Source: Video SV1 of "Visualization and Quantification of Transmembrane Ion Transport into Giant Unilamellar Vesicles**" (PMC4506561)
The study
The authors make giant unilamellar vesicles (synthetic, no cells) from POPC and cholesterol (7:3), with or without a synthetic anion carrier, a bis(thioureido)decalin, in the membrane. They test by microscopy whether chloride crosses the membrane in exchange for nitrate.

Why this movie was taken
It is one of four time-lapses (SV1-4) covering 0, 0.01, 0.04 and 0.1 mol % carrier. From file order this is probably the 0 % control, but no caption or label confirms the dose. Green is lucigenin, a chloride-sensitive dye trapped inside the vesicles, which dims when it meets chloride. Single-panel confocal view, 488 nm excitation. Vesicles start in 225 mM NaNO3, with sucrose inside and glucose outside; NaCl is added to the chamber (about 50 mM outside), by the general protocol 30-60 s after imaging starts. Recordings last roughly 5 min; frame interval and scale are not given. The gel used was designed to yield vesicles of 10-40 µm diameter.

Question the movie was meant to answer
Does the lucigenin fluorescence inside individual vesicles change over time after NaCl is added outside, and do all vesicles behave alike?

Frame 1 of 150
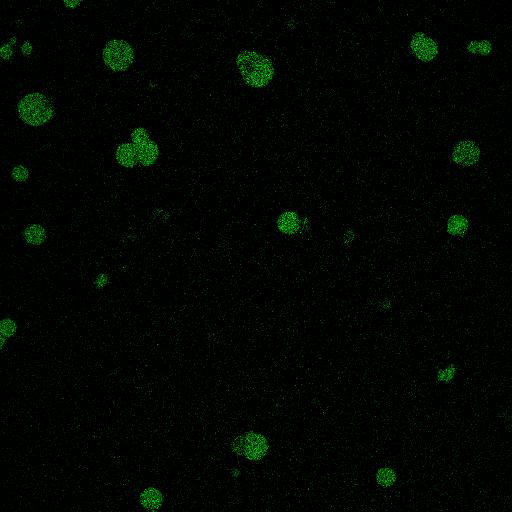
These are synthetic vesicles, not cells: each is a POPC and cholesterol bilayer enclosing a droplet of sodium nitrate, sucrose and lucigenin. Lucigenin reports chloride because collisions with that ion quench its excited state, while nitrate barely affects it. A plain bilayer of this kind is known to pass chloride very slowly, since a small charged ion must shed its water to enter the oily core. A carrier such as the bis(thioureido)decalin binds the anion through hydrogen bonds and shuttles it across, exchanging chloride for nitrate so that no net charge builds up. The NaCl addition will test whether these membranes, probably carrier-free, let chloride in.

At this point, the vesicles look loaded and sealed: lucigenin fills their lumens, while the surrounding solution is nearly dark. That fits a chloride-free interior before the addition, although one frame cannot show when salt arrives. Loading is uneven: the plain round vesicle at the right is well focused yet only about two-thirds as bright as the trio, so each vesicle must be compared with its own start. Most vesicles are single and round, but some touch, including a trio that keeps distinct lobes, so their contents probably remain separate. A dim patch inside one large vesicle may be a nested compartment with little dye. The faintest small vesicles probably lie mostly outside the focal plane, so their dimness should not be read as quenching.

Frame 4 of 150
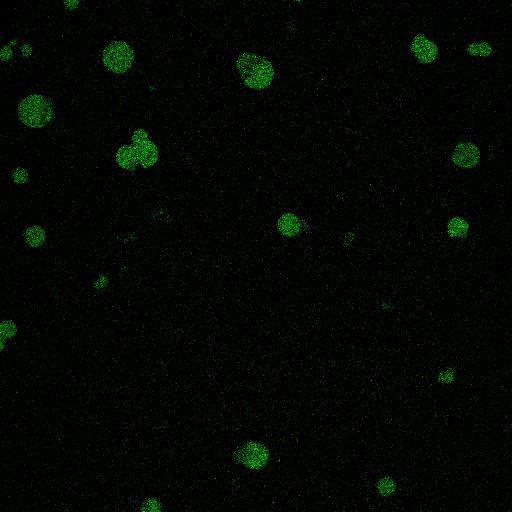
The membranes still keep lucigenin in and show no sign of letting chloride through: the lumens stay about as bright as before, beyond the noise between neighbouring frames, and no vesicle bursts or fuses. This does not yet test permeability, because salt may not have been added. If the recording lasts about 5 minutes, only a few seconds have passed.

What changes is position. The vesicles hold still until the latest frame, when nearly all shift slightly the same way and those nearest the lower edge shift several times farther. Such a shared, sudden displacement is passive, probably a bump to the chamber or a pulse of fluid; because the scan records the lower part last, the gradient may only mean that motion sped up mid-scan. It could herald the salt addition but does not prove it. The dim lobe beside one lower vesicle travels with it, so the two probably adhere. The dim patch I called nested may instead be a partly overlapping neighbour.

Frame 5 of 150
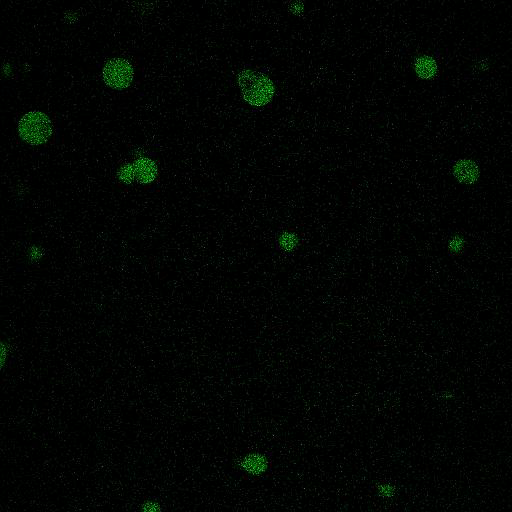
The vesicles are being moved as one body, and the smaller ones drop out of the focal plane, with no sign yet that chloride is reaching their lucigenin. The large vesicles keep their diameter and most of their brightness. Small neighbours shrink in cross-section or nearly vanish, and the trio's smallest lobe fades beside its largest. Small vesicles exchange anions faster because they have more membrane per volume, but quenching would dim a lumen without narrowing it. Vesicles filled with sucrose settle in glucose, so small ones reach less high above the floor; the plane has probably risen relative to them.

The upper vesicles now shift most and the lowest least, the reverse of the last step. This supports the earlier reading that motion began mid-scan, so the chamber probably moved rigidly. Pipetting salt could do this, but its arrival is unproven. Fading here should not count as transport.

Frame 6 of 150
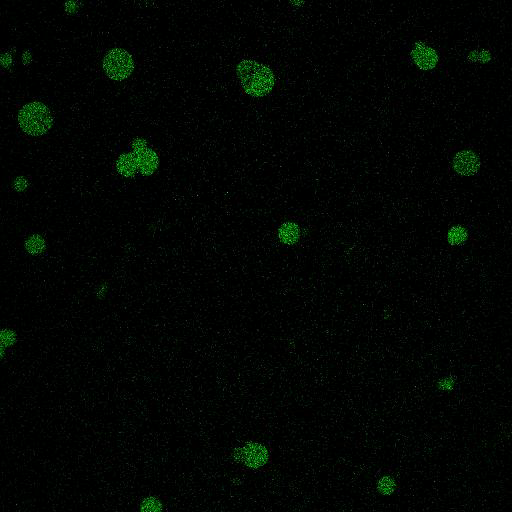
The small vesicles never lost their lucigenin or took up enough chloride to dim it: their lumens return within one frame. The trio's smallest lobe reappears, its middle lobe widens, and faint vesicles across the field regain clear round sections. Collisional quenching can reverse, but only if chloride leaves the lumen, which is implausible this fast while the large vesicles keep their diameter and roughly their brightness. The focal plane has probably dropped back toward the vesicles' equators, supporting the earlier focus explanation.

Most vesicles shift together again by a similar amount, keeping their spacing, so the chamber is probably still being disturbed; salt addition remains possible but unproven. The trio keeps its lobes through the movement, which suggests adhesion without fusion. The vesicle with the dim patch now shows a rounded, dimmer lobe pressed against a brighter body, favouring an attached, low-dye neighbour, although a nested compartment is still possible.

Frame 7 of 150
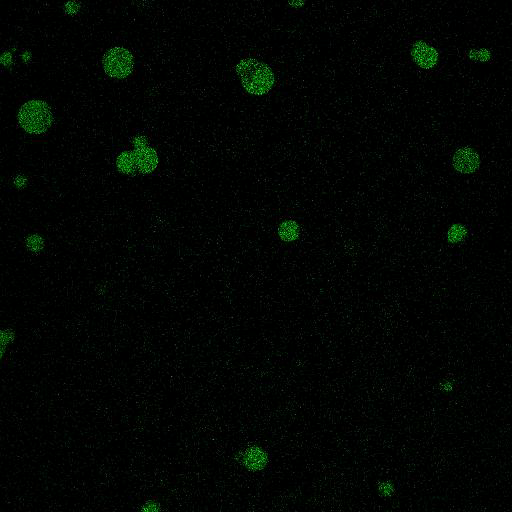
The membranes still appear to hold chloride out, and the vesicles are still being moved relative to the focal plane. Large lumens across the upper field keep their diameter and lucigenin brightness within noise. The losses are mostly among small, low-lying vesicles: toward the lower edge one narrows and dims, and the dim lobe beside its larger partner almost disappears while that partner stays bright. Since both face essentially the same outside solution, salt arriving nearby would not by itself explain the difference. Small size could speed chloride entry, but the loss of cross-section again favours a rising plane, so the refocusing seen in the last step was not lasting.

The upper and middle vesicles now shift one way and the lowest ones the opposite way. Chamber motion that reversed mid-scan probably explains this, although local flow is possible. Salt arrival remains unproven, and the trio still keeps separate lobes, with no visible fusion or bursting.

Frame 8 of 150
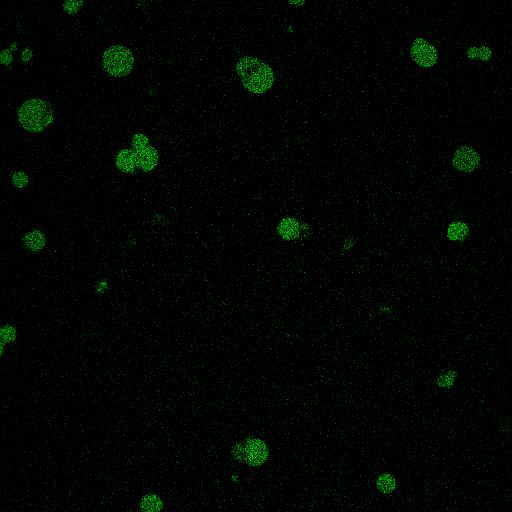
The vesicles have kept their lucigenin, and the losses in the last step reverse, so chloride entry did not cause them. Small, low-lying vesicles widen and brighten again: the trio's smallest lobe regains a clear section, the dim lobe returns beside its bright lower partner, and several vesicles toward the lower edge fill out. Large lumens barely change in diameter or brightness. The focal plane has probably dropped back toward the floor, where small sucrose-filled vesicles rest.

This lower slice also reveals small neighbours against two vesicles that had looked single, the large one at the left and the one near the centre. They were probably attached already, below the plane, since budding or new adhesion would not explain the simultaneous return of separate vesicles elsewhere.

All vesicles shift the same way, the lowest ones farthest, so disturbance of the chamber probably continues. Whether salt has arrived is still unproven, and useful brightness comparisons need a stable focus.

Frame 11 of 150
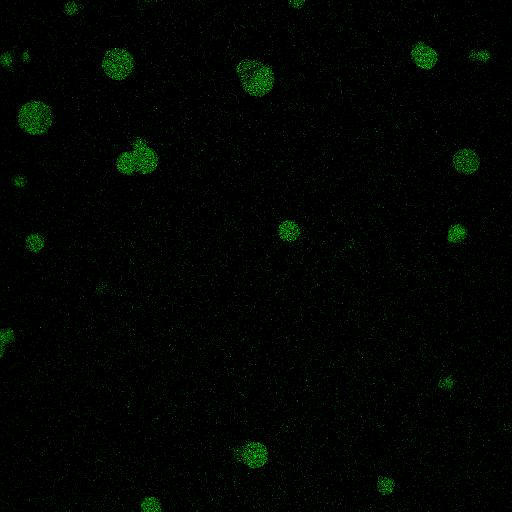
The vesicles still show no chloride-driven loss of lucigenin. They hold nearly still for two frames while the faintest small ones fade slightly. Then almost all shift the same way together, and the small vesicles drop out of the focal plane again. Large lumens keep their diameter and, within noise, their brightness.

The losses again follow size: the trio's smallest lobe fades while its partners persist, and the little neighbours seen against the large left vesicle and the near-central one vanish, leaving round single outlines. That supports the idea that these neighbours sit lower and come and go with focus. Chloride entry could dim small vesicles first, but would not by itself narrow them just as the whole field moves. The plane has probably risen slowly, then jumped.

The pause followed by a new shift suggests intermittent disturbance of the chamber; salt arrival remains unproven. The large vesicles, whose sections change least with focus, are the safer reporters of later quenching.

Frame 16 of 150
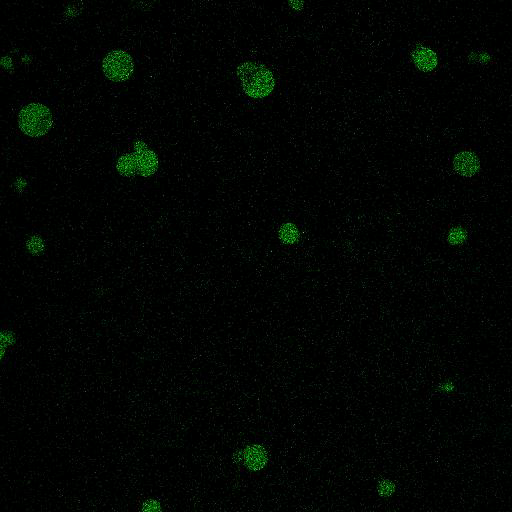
The membranes are still holding lucigenin in, with no sign that chloride is quenching it. Large lumens keep their diameter and brightness within noise, while the small vesicles fade, recover in a single frame as the field shifts, then fade again after it shifts back. Chloride entry would have to reverse to produce that recovery, so changing focus remains the better explanation.

The upper double vesicle keeps a dimmer lobe beside a brighter one. In a shared lumen of this size, dye should mix by diffusion within about a second, so a membrane probably separates the two, whether nested or adhering; part of the contrast could come from how the plane cuts them. The trio's lobes also stay distinct, with no visible fusion.

The last two frames are nearly still. If 150 frames span about 5 minutes, roughly 30 seconds have passed, so the earlier jolts may have preceded the protocol's salt addition. The stable brightness so far may therefore be only a baseline.

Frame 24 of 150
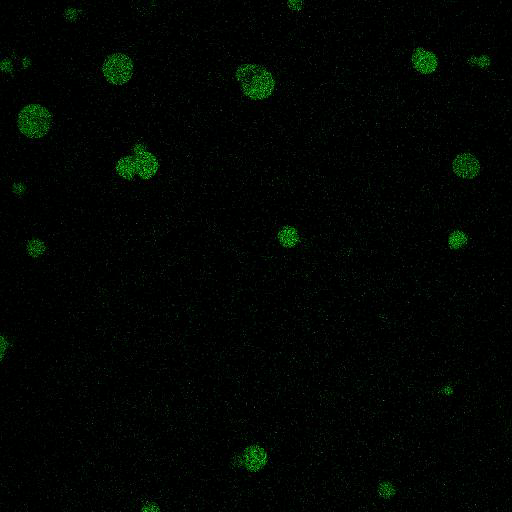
The membranes still keep lucigenin in, and no lasting quenching appears. Large lumens hold their brightness within noise. The trio's smallest lobe nearly vanishes and several small vesicles fade, then most recover within a few frames, consistent with another brief focus change rather than chloride entry and exit.

If the movie spans about 5 minutes, this stretch falls at roughly 30 to 50 seconds, inside the protocol's window for adding salt. Steady brightness cannot date that step: a carrier-free bilayer should look the same before and shortly after it, and the nearly dye-free outside solution cannot report chloride. The large vesicles also keep their diameter, so there is no visible osmotic shrinkage.

In the upper double vesicle, the dim area now looks more like a pocket partly rimmed by lucigenin than a uniformly dim lobe. This weakens my earlier preference for a low-dye neighbour; a nested, dye-poor compartment or a gap between adhering membranes fits as well.

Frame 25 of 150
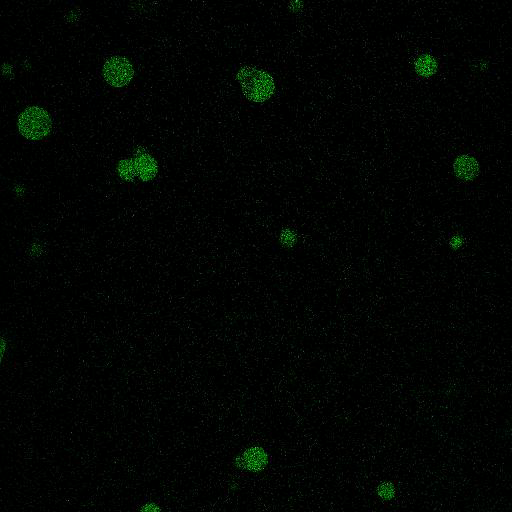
The membranes still give no sign of admitting chloride: the two large upper-left vesicles keep their width and lucigenin brightness within noise. The sudden losses are again size-dependent. The small vesicles at the left and right narrow or fade, the pair near the upper right almost vanishes, and its neighbour loses a side bulge and becomes round. Quenching would dim a lumen without narrowing it, so these vesicles have probably slipped below a rising plane as the field shifted.

The lowest vesicles behave differently. The bright lower one keeps its size, and its dim partner becomes clearer. Because they are scanned last, the plane had probably dropped back by then; this is not evidence for different permeability. The jolt falls in the estimated salt-addition window but does not prove addition.

The upper double vesicle now shows two rounded lobes with a notch between them, swinging the balance back toward adhering neighbours, although a nested compartment remains possible.

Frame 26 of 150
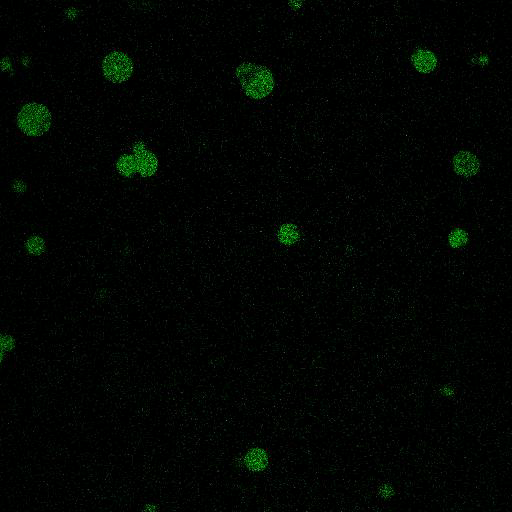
The membranes have kept their lucigenin: the small upper and middle vesicles that faded in the last step fill out again within one frame, which chloride entry would not allow. The trio regains its smallest lobe, the near-central and right-hand small vesicles widen, and the upper-right pair reappears, while the large upper-left vesicles keep their diameter and brightness within noise.

The lowest vesicles again do the opposite. The bright one stays round and in place, but its dim partner nearly disappears and the small ones beside the lower edge weaken. Both halves have thus reversed, as expected if the plane first sat low and then rose during this scan. This supports repeated chamber disturbance rather than regional differences in permeability.

In the upper double vesicle, the dim area lies between the outer lobe and the brighter body. Adhering vesicles could overlap there, but a nested, dye-poor compartment still fits. Salt arrival remains unproven.

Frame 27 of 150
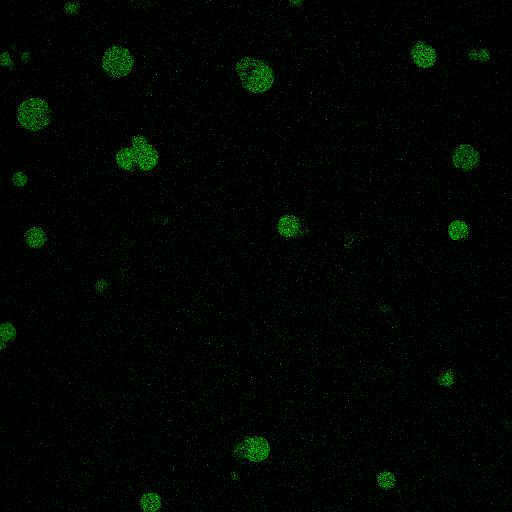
The membranes have still not let in enough chloride to dim their lucigenin, and the small vesicles now show this too. Small vesicles across the whole field fill out together: the lowest ones widen and brighten, the dim partner returns beside the bright lower vesicle, and the upper-right pair regains two lobes. Well-focused small lumens look about as bright as large ones. Chloride entry should dim small vesicles first, because they have more membrane per volume, so this argues against appreciable transport so far.

The near-central vesicle again shows a faint neighbour on the same side as before, supporting a lasting attachment below the usual plane. The plane has probably dropped for the entire scan. All vesicles shift the same way, the later-scanned ones farther, consistent with the chamber still moving. Salt arrival remains unproven.

The upper double vesicle's dim pocket now sits within a smoother common outline, which slightly favours a nested, dye-poor compartment.

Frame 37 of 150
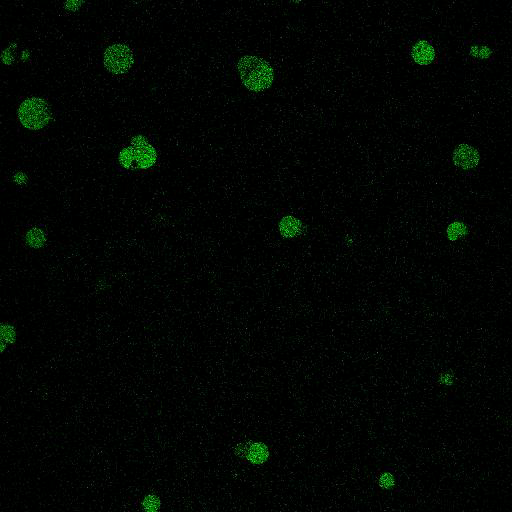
Most vesicles are now losing water: they narrow while their lucigenin brightens, so salt has probably just reached them. Sodium chloride crosses a bilayer far more slowly than water, so water leaves and the trapped dye becomes more concentrated. Over these ten frames small vesicles toward the lower edge lose about a sixth of their diameter, and the trio and the upper-right vesicle brighten by about a fifth, while the large left vesicle only begins to. Small vesicles should lead, having more membrane per volume. A focus change could narrow a section but would not by itself brighten its core, and the jolts have stopped. In companion recordings of this study, a similar run of jolts is followed by narrowing, then dimming. Here most lumens brighten, the opposite of quenching, so their membranes are excluding chloride.

The large round vesicle beside the upper double and the plain round one at the right narrow only slightly and do not brighten; quenching is not yet clear in them.

The trio closes around a dark pocket on its lower side, and the small right-hand vesicle gains a notch. Deflating POPC vesicles are known to fold surplus membrane inward around outside solution (PMC10859933), which may happen here, although touching neighbours cut at another height could look similar. There is no visible fusion.

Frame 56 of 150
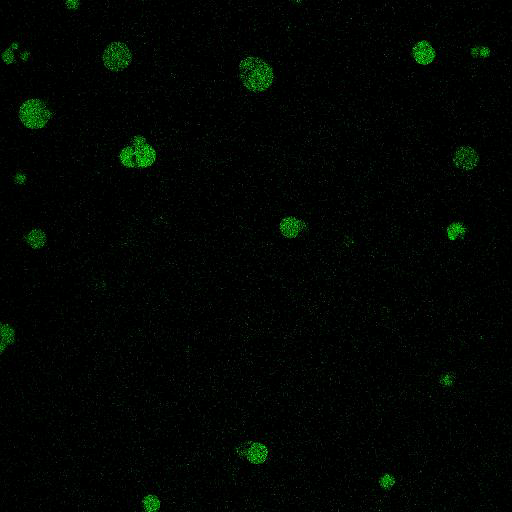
The vesicles complete most of their shrinkage, and the first departures from chloride exclusion appear. The large left vesicle narrows to about nine-tenths of its earlier diameter and brightens by roughly a quarter over this interval, as expected if the same lucigenin is held in less water. The trio and the upper-right vesicle, smaller and earlier, level off about two-fifths brighter than before the salt. The upper double and the near-central vesicle shrink less and brighten less, which supports concentration rather than a brighter lamp. These vesicles are holding their dye and admitting no detectable chloride.

Two large round vesicles do not follow: the one between the left-hand one and the upper double, and the plain one at the right. Both narrow by several percent, yet each dims by about a tenth instead of brightening. Chloride has probably begun to enter them and quench the concentrating dye, although dye leaking out would look similar.

The trio's dark pocket lengthens and moves inward, ending as a slit between the two larger lobes, and the right-hand vesicle's notch deepens. Surplus membrane folding in after water loss fits both, but shifting attached or nested vesicles remain possible. The lobes stay distinct, without visible fusion. Faint neighbours persist beside the large left and near-central vesicles, supporting stable attachment.

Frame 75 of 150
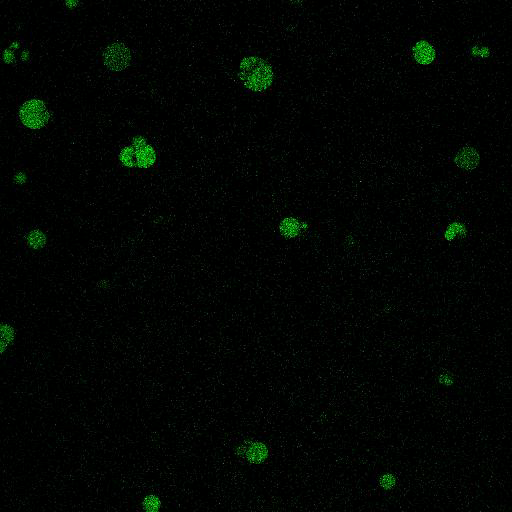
The vesicles no longer behave alike: the large round vesicle between the left-hand one and the upper double loses almost a third of its lucigenin signal in this interval, gradually, while its diameter falls only a few percent. Focus is a poor explanation because its outline stays full and its neighbours stay bright; general bleaching should dim them too. Chloride has probably entered this vesicle and quenched the dye, perhaps through a membrane defect, although lucigenin leaking out would look similar. The plain round vesicle on the right, above the notched one, also loses signal, about half as fast. The lower vesicle with the dim partner slips by about a tenth, close to the noise.

The bright majority, including the large left vesicle, have stopped shrinking and hold the higher brightness they gained, so they keep both their concentrated dye and their barrier to chloride.

The notched vesicle now curves around a deeper dark pocket, which may be surplus membrane still folding inward. The near-central vesicle's neighbour appears as a compact bright bud, probably an attached vesicle coming into the plane. The trio keeps its lobes, with no visible fusion.

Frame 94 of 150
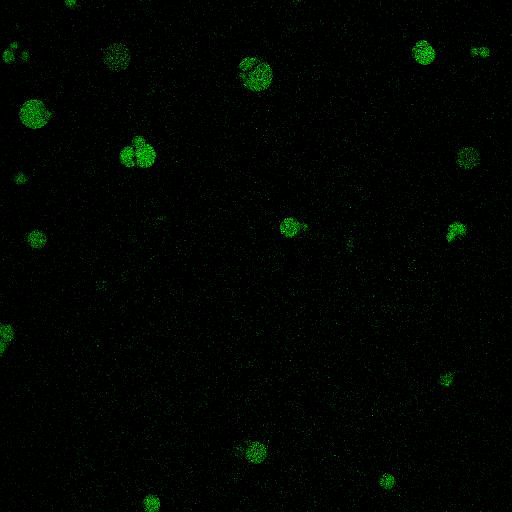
Two vesicles keep losing lucigenin signal while the majority still exclude chloride. The large round one near the upper double still loses about a fifth of its signal but is slowing. The plain round one on the right fades by about an eighth at nearly its earlier steady pace, so it remains the brighter of the two. Neither is bursting or leaving focus: both stay round, although the right-hand one still narrows slightly, as if it were losing water late. Such gradual fading suggests slow exchange through a small or transient defect, with chloride entering as nitrate leaves. Lucigenin leakage remains possible, since the surroundings would dilute escaped dye beyond detection. Bright neighbours in the same field argue against general bleaching, and the outliers are not the smallest vesicles, so surface-to-volume ratio alone cannot explain them. The lower vesicle with the dim partner also continues to fade slightly, which could be a weaker version of the same process.

The upper double vesicle now shows a sharper dark seam between its lobes within one nearly round outline. This favours a nested compartment separated by dye-poor fluid, though tightly pressed neighbours could look similar. The trio keeps its dark slit, with no visible fusion.

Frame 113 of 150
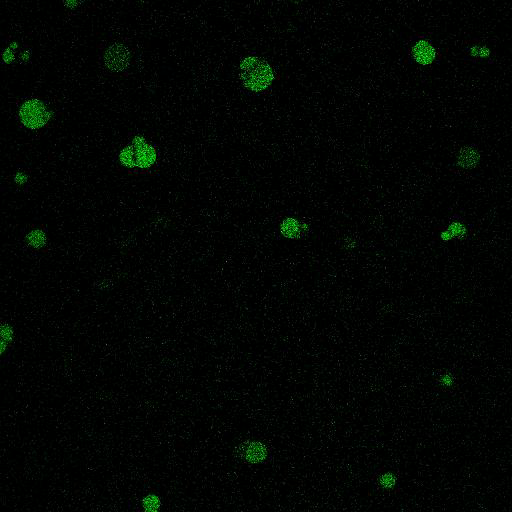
The vesicles that dim now differ from one another, while the bright majority still exclude chloride. The large round one near the upper double has nearly levelled off at a little under half its starting signal. The one on the right has not: it loses about another eighth. The lower vesicle with the dim partner falls by a similar share, now beyond noise and with a steady diameter, so it is probably a third, slower leak, though a focus effect on this lowest vesicle cannot be excluded.

The plateau is too bright to be chloride at equilibrium with the outside: in the strongly quenched companion recordings of this study, most vesicles fall to about a tenth of their starting signal. The first vesicle probably passed only part of the possible chloride, or lost part of its dye, before its defect resealed.

The notched vesicle is remodelling: its curved arm gradually rounds into a small bright lobe joined to the body by a narrow waist. Surplus membrane left by water loss may be budding outward, or an attached vesicle may be rotating through the plane. Lucigenin in both lobes shows no obvious loss.

The upper double's seam breaks into smaller dim patches within a nearly constant outline, probably nested compartments shifting rather than fusing. The trio keeps its slit.

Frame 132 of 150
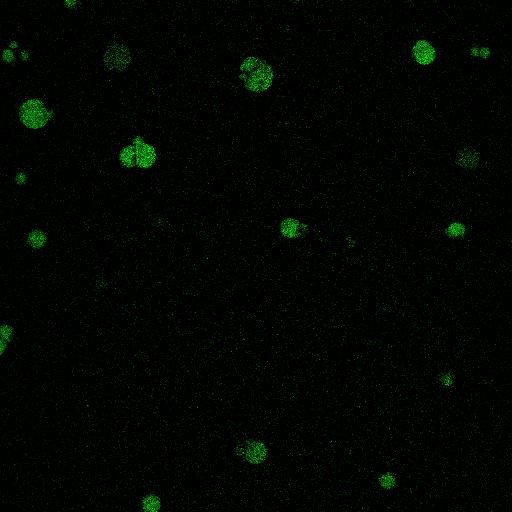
The vesicles still divide into a bright majority that exclude chloride and a few that have dimmed. The large round one near the upper double stays flat at a little under half its starting signal, which supports a leak that has stopped. The one on the right keeps declining, by about another seventh, and becomes as dim as the first, so whatever lets chloride in, or dye out, is still open. Both stay as narrow as water loss left them; a large open pore should let salt and sugar equalise and the vesicle refill, so a small or anion-selective path seems likelier. The lower vesicle with the dim partner nearly pauses. If the movie spans 5 minutes, the bright lumens have resisted for well over two minutes since they began to shrink.

The notched vesicle loses its small lobe gradually, leaving a compact oval body that stays bright. The lobe probably turned or moved out of the plane, or was drawn back into the body; chloride would not erase its outline. This weakens my suggestion of progressive outward budding.

The upper double's dim patches give way to clearer rounded lobes inside much the same outline, and the trio's slit sharpens. Their dye-filled compartments remain separate, perhaps shifting slowly, without visible fusion.

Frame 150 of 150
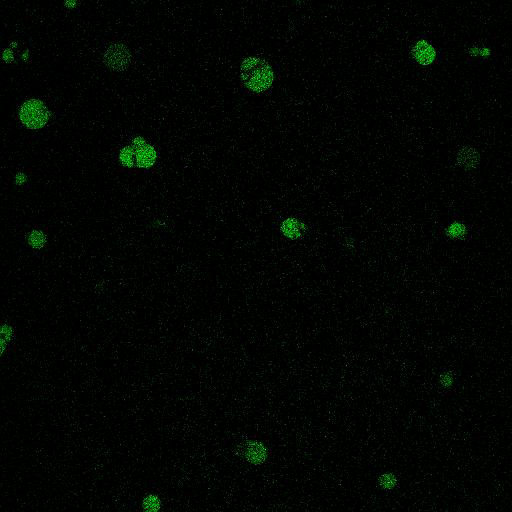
The vesicles remain divided to the end. Most keep their lucigenin as bright as after the water loss, apart from small declines that slow bleaching could explain. The large round vesicle near the upper double holds its plateau at a little under half its starting signal. The right-hand one still edges down and never levels off clearly. The lower vesicle with the dim partner has lost about a third of its brightness since its peak after shrinking, far more than the brightest vesicles, so it probably leaks slowly too.

If salt arrived when the vesicles began to shrink, most membranes have excluded chloride for about four minutes, as expected for a carrier-free bilayer. A few individual failures, each at its own pace, fit rare membrane defects better than a carrier shared by every vesicle, but this does not prove the dose. The shrunken vesicles do not swell back, so the osmotic gradient also holds.

The upper double vesicle's lobes shift inside an outline that ends nearly round, with a dark seam remaining, which favours nested compartments. The trio keeps its slit and separate lobes. The small neighbour of the large left vesicle only flickers, fading and returning within a few frames, so it stays attached.

